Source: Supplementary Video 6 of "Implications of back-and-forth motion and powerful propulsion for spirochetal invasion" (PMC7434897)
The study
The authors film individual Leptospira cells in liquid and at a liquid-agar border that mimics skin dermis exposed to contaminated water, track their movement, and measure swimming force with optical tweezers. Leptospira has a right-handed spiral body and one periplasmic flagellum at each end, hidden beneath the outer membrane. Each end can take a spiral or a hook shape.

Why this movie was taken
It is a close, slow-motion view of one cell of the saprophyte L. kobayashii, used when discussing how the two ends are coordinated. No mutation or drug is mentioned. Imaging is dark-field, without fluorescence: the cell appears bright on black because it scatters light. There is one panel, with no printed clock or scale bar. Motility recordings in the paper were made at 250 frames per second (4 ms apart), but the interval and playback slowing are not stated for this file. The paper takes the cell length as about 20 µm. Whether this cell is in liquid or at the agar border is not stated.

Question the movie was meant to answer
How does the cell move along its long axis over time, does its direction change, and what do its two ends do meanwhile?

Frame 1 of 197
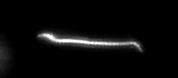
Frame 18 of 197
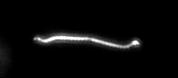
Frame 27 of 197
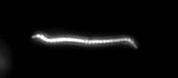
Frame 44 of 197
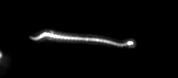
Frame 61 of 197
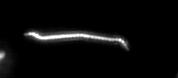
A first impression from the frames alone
Leading and trailing gyration rates appear to vary inversely in both runs. Seen, from the approximate cycle lengths in the notes: in the first run, a leader cycle of about 4 frames goes with a trailer cycle of about 12-14 (frames 27-44, 110). When the leader takes 7-11 frames (61, 86), the trailer takes about 7-10. In the second run the leader slows from about 2 to 5 frames per turn while the trailer quickens from nearly still to about 24 and then 16-18 frames per turn. Frame 68 fits poorly. Inference: the observed gyration may be the sum of motor rotation relative to the body and a shared body roll, so a change in roll would slow one end and speed up the other without either motor changing. A shared torque balance is another possibility. It would also mean that a 'slow' hook does not prove a slow motor.

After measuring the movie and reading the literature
Leptospira's two ends trade speed only loosely
In one swimming Leptospira cell, when the front end whirled faster the rear end often whirled more slowly, but only in parts of the film, and changes in the rolling of the body between them do not explain it.

This rests on one cell in two runs; no other movie could test it, and torque was not measured.

A swimming Leptospira has three turning parts: a leading spiral end, a trailing hook end, and the body between, which rolls the other way. The first reader noticed that when the leader whirls fast the hook seems slow, and suggested that changing body roll shifts both readings while the motors stay constant.

I traced the cell in all 197 frames. The inverse trend is partly real. In run 1, frames 19-105, rho is -0.67 or -0.45 by two ways of measuring the hook, and 0 of 20 time shifts do as well. But over frames 41-110 it is between zero and -0.27, counting leader peaks per hook turn shows nothing, and around frame 80 both ends are slow. In run 2 the leader slows from 0.46 to 0.22 turns per frame while the hook nearly stalls and then quickens. Over six half-turns rho is -0.60, p 0.2: effectively one event.

The explanation can be tested, because the short coil of the body shows as 3.6-pixel bands that slide backward as the cell swims and reverse when it reverses. Roll is 0.18-0.32 turns per frame in run 1 and about 0.17-0.25 in run 2. Converting end rates to the body frame does not make them constant in either run, whichever sign is used. In run 2 roll changes far less than the leader; in run 1 the gap is smaller, since roll itself varies by 0.14. If both ends turn in one spatial sense, as published, changing roll would also speed or slow both together; a simulated cell gives +0.99. That sense was not established in this movie.

The reader's second idea, shared torque balance, survives as a correlation. Roll rises with both end rates, more per turn for the hook; R2 is 0.57-0.74 in run 1 and 0.27 in run 2, beating 20 of 20 and 9 of 9 shifts. At steady roll this implies a loose trade-off. Effective samples are few, and single-end correlations with roll are weak. The leader also whirls faster when its sweep is narrower, so changing load at one end may suffice. Chance overlap of slow changes remains a serious rival.

The caution that a slow hook does not prove a slow motor stands, but it follows from known counter-rotation. The source paper's four figures and supplement show no end rates. Frequencies in hertz depend on an unstated frame rate.

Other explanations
1. First reader's model: constant motors plus changing shared roll. About 3%. For: both ends ride on one rolling body (established); roll does vary by 0.14 in run 1. Against: body-frame rates are not steadier in either run. The sign is also wrong if both ends turn in one spatial sense, as the 2022 review implies (spiral CW, hook CCW, each viewed at its own tip from outside): roll would then change both ends together, and the synthetic version gives rho +0.99. Untested here: brightness phase shows each end's apparent sense flips between runs but cannot compare the two ends. The first objection does not depend on sign.

2. Chance alignment of slow drifts. About 30%. For: strength depends on frames and method, -0.74 to about 0; run 2 is one trend. Against: f19-105 beats all 20 shifts with either hook estimator, and both runs lean the same way.

3. Aliasing or tracking artefact. About 5%. For: the leader reaches 0.47; the long-window phase tracker reads the leader too low late in run 1. Against: wave direction stays coherent in run 2, and the main changes are visible in the raw kymograph.

4. Active signalling between the motors. About 2%. Nothing in the movie requires it.

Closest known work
Nearest opened: PMC8837006 (2022 review). Same: spiral and hook defined by opposite gyration seen from each tip; flagellar counter-torque turns the protoplasmic cylinder; PC about 100 Hz, spiral about 50 Hz; calls for closer analysis of the two ends' timing. Differs: passages read give no time-resolved rates of both ends and roll in one cell. What is left as new is only that measurement in one cell.

PMC7434897 (source, opened): same cell; no rates. PMC7065911 (opened): flagellar curvature deforms the end; no end rates in passages found. PMC5892894 (opened): no match for gyration, rotation rate, torque or roll.

From memory, not opened and not found in search: Berg, Bromley and Charon 1978; Nakamura et al. 2014 on helical motion of Leptospira, the likeliest place for simultaneous roll and gyration rates. Searches: checks.

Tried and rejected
Tip-referenced body-coil phase: a 1-px tip error is about 0.28 of the 3.6-px coil; used lab-frame bands minus smoothed translation. Upper-edge bands: contaminated by the fixed seam at x about 90; used the lower edge. Brightness as depth to fix absolute rotation sense: ambiguous between ends. Phase-demodulated leader with a long spatial window: too low late in run 1, where tip peaks are about 4 frames apart. 20-frame spectra for the run-2 hook: cannot resolve half-turns of 27 frames.

